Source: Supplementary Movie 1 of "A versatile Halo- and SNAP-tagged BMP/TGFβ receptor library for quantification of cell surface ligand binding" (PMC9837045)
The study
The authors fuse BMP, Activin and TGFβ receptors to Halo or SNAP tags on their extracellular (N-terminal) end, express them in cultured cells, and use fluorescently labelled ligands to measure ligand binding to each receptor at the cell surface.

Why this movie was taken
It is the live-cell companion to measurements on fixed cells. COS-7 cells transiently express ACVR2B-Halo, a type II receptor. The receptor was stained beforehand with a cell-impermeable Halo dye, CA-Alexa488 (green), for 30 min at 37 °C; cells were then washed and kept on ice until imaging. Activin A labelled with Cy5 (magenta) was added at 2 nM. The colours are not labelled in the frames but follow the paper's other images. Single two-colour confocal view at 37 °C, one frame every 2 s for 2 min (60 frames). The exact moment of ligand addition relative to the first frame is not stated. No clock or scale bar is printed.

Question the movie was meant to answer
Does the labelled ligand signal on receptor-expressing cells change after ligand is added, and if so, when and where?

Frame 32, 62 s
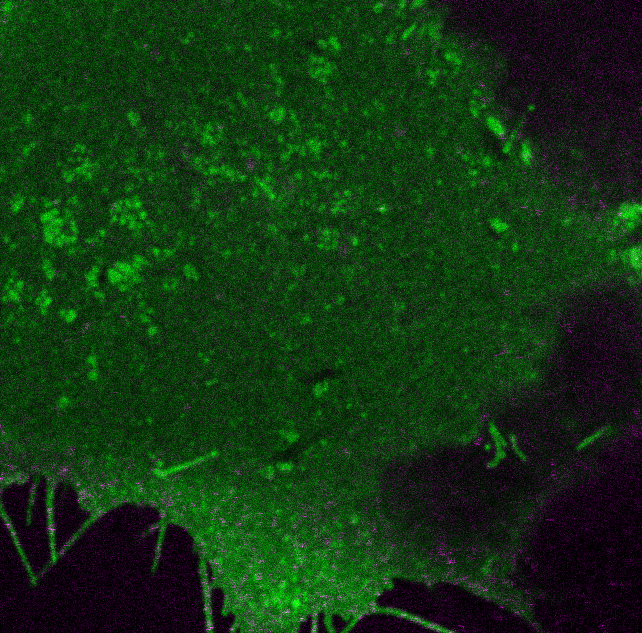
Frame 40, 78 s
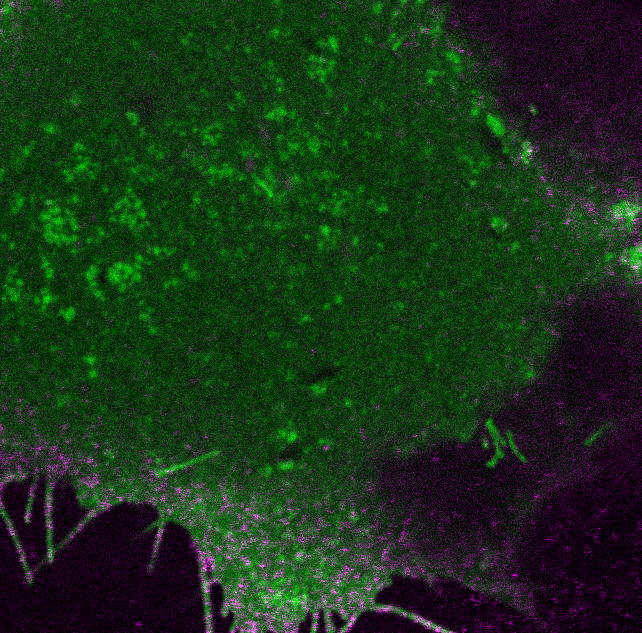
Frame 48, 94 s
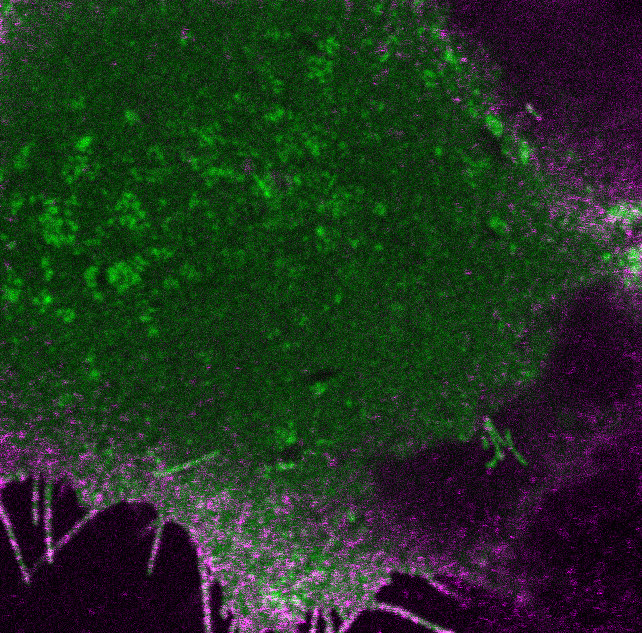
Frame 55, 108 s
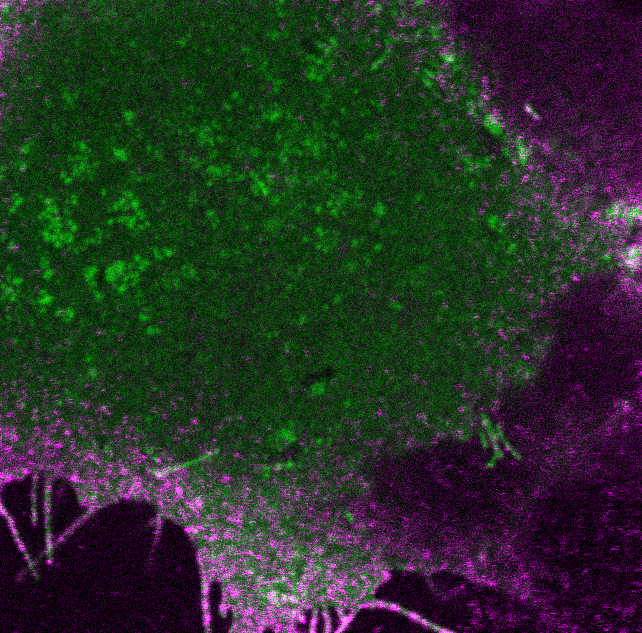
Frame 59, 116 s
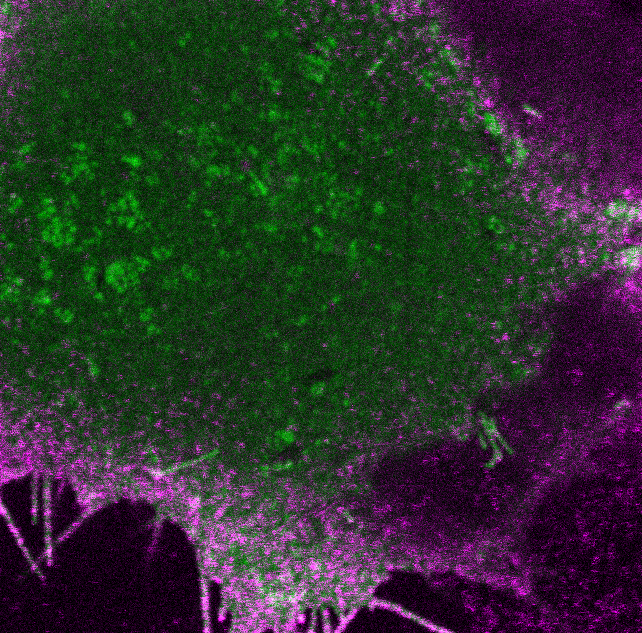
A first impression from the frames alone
Activin A loads receptor from the cell edges inward and leaves the receptor-covered centre sparse. The frames show a flat Cy5 baseline, first specks on the lamella near 54-56 s, clear marginal signal by 60-62 s, and an uneven inward spread that is still going at 118 s. ACVR2B covers the cell body throughout, so receptor presence alone does not predict where ligand appears. A section near the glass, with edge receptors capturing ligand that diffuses into the narrow ventral cleft, would explain it (inference). Inward diffusion of bound receptor, or more membrane in focus at thin margins, could contribute. If supply limits loading, cell-surface binding curves from such a plane would underestimate the on-rate.

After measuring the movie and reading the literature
Ligand loads cell edges before the receptor-covered centre
In the one cell filmed, fluorescent Activin A fills receptors at the rim first (6 of 6 stretches of edge measured) and reaches only about 10-15 micrometres inward in a minute, leaving the receptor-covered middle nearly empty; slow seepage beneath the cell is the likely but untested cause.

The deciding tests are missing: there is no dorsal plane, dose series, receptor-level series or second movie. What follows is one cell.

Seen: labelled Activin A reaches this ACVR2B cell from its edges. Cy5 is flat for about 54 s; specks then appear on the lower lamella, followed by the other margins. I divided the edge into six sectors. In 6 of 6, ligand per unit receptor signal falls at every step inward; in 5 of 6 every deeper band that brightens does so later, and in the sixth the outer two bands are reversed by one frame. At one receptor signal level, Cy5 falls 12-fold from rim to 16-22 um inside. The same measurement before ligand arrives shows no rise. Saturation, bleaching and drift do not explain it.

Two qualifications. Receptor signal still matters locally: at fixed distance Cy5 follows it (rho 0.71 to 0.30). And the 'inward front' is mostly a gradient gaining height: a fixed contour advances from 5 to 13 um, while the half-distance at lower left moves only from 6.7 to 8.0 um, although the tail does widen.

Inferred: ligand seeps slowly beneath the cell and receptors catch it on the way. Free solution would equalise in seconds. A capture calculation with assumed constants gives lengths of 4-8 um, close to those seen late, but predicts almost no widening. Fits to profile shape favour spreading in three of four corrected comparisons. Spreading of bound receptor would, however, need 1-2.4 um2/s, against 0.04 published for ACVR2B in COS7 at 15 C. Exposed dorsal membrane in the section probably adds to the outer rim. Filopodia match the outer band in only 3 of 6 sectors. Capture is therefore not separated from slow access alone.

The authors display this behaviour: Supplementary Fig. 4 shows the bright rim and dark centre, apparently of this cell, under 'Diffusion and binding'; the text says only that binding occurs within minutes. Fixed cells after 30 min at 4 C vary: dim centres in Fig. 2b, partly shared by receptor, and only mild in Fig. 4b and U2OS cells.

The nearest opened paper is thus the source itself; what remains is the measurement and a testable cause. For this movie, ROI position and plane would affect any binding rate read from it. The claim that published curves underestimate on-rate is untested, as the passages I read fit none from this movie.

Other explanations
1) Inward drift of bound receptor (about 12% as main cause). For: spreading profiles fit as well or better in 3 of 4 corrected fits. Against: they need D 1.0-2.4 um2/s; published ACVR2B in COS7 is 0.04 um2/s, unchanged by Activin A (measured at 15 C, so faster at 37 C); fixing 0.04 fits badly (rms 15.6 v 3.5, lower-left tail). Persistent speck correlations broaden at about 0.01-0.02 um2/s, but a fast fraction would be missed (my reading of). 2) Section geometry, exposed dorsal membrane in focus near thin edges (about 20% as main cause). For: the local Cy5-488 correlation (0.71 at 3-6 um) and the brighter lamella. Against: 12-fold fall at matched 488 signal. It likely adds to the outer ~6 um. 3) Interior green not ligand-accessible surface receptor (about 8%): puncta may be endocytosed and Methods stain at 37 C; the dye is cell-impermeable and smooth signal is continuous with the margin; no pixel test separates this. 4) Uneven bulk arrival: explains some sector-to-sector timing (outer onset frames 29-35), not the inward gradient in every sector. 5) Bleaching, bleed-through, saturation, drift: rejected by checks and the pre-onset null in a check.

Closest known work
Nearest opened: PMC9837045 (the source): its Supplementary Fig. 4 displays the same rim-first pattern. What is left as new is only the measurement: distance profile, receptor-matched comparison, timing, and a proposed cause. PMC10854824 (opened): ACVR2B in COS7, D 0.04 um2/s, 70% mobile, unaffected by Activin A; same receptor and cell line, but receptor mobility, not ligand arrival. PMC7652837 (opened, passages): basal receptors diffuse more slowly than apical on glass; same surface distinction, no ligand supply. PMC5711959 (abstract only): VEGFR2 moves to the basal face on ligand-coated matrix; immobilised ligand, reverse geometry. Ten searches found no paper showing soluble growth factor loading ventral receptors edge-first; this is weak evidence. Diffusion with capture is textbook.

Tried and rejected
First fits used spline-shifted frames that destroyed zero pixels and gave NaN (a check fit section); redone with whole-pixel shifts. Profile shape does not select a mechanism and leans towards spreading in 3 of 4 corrected comparisons. Shorter Cy5 correlation down than across scan lines could be blinking or noise and was not used. Neighbouring weakly green cells gain Cy5 (21 -> 55 and 15 -> 47) with a shallow gradient beyond a few um; longer reach at low receptor would fit capture, but outlines, focus and unlabelled receptor are unknown. My earlier statement that receptor amount does not predict loading was too strong: it does at a fixed distance.

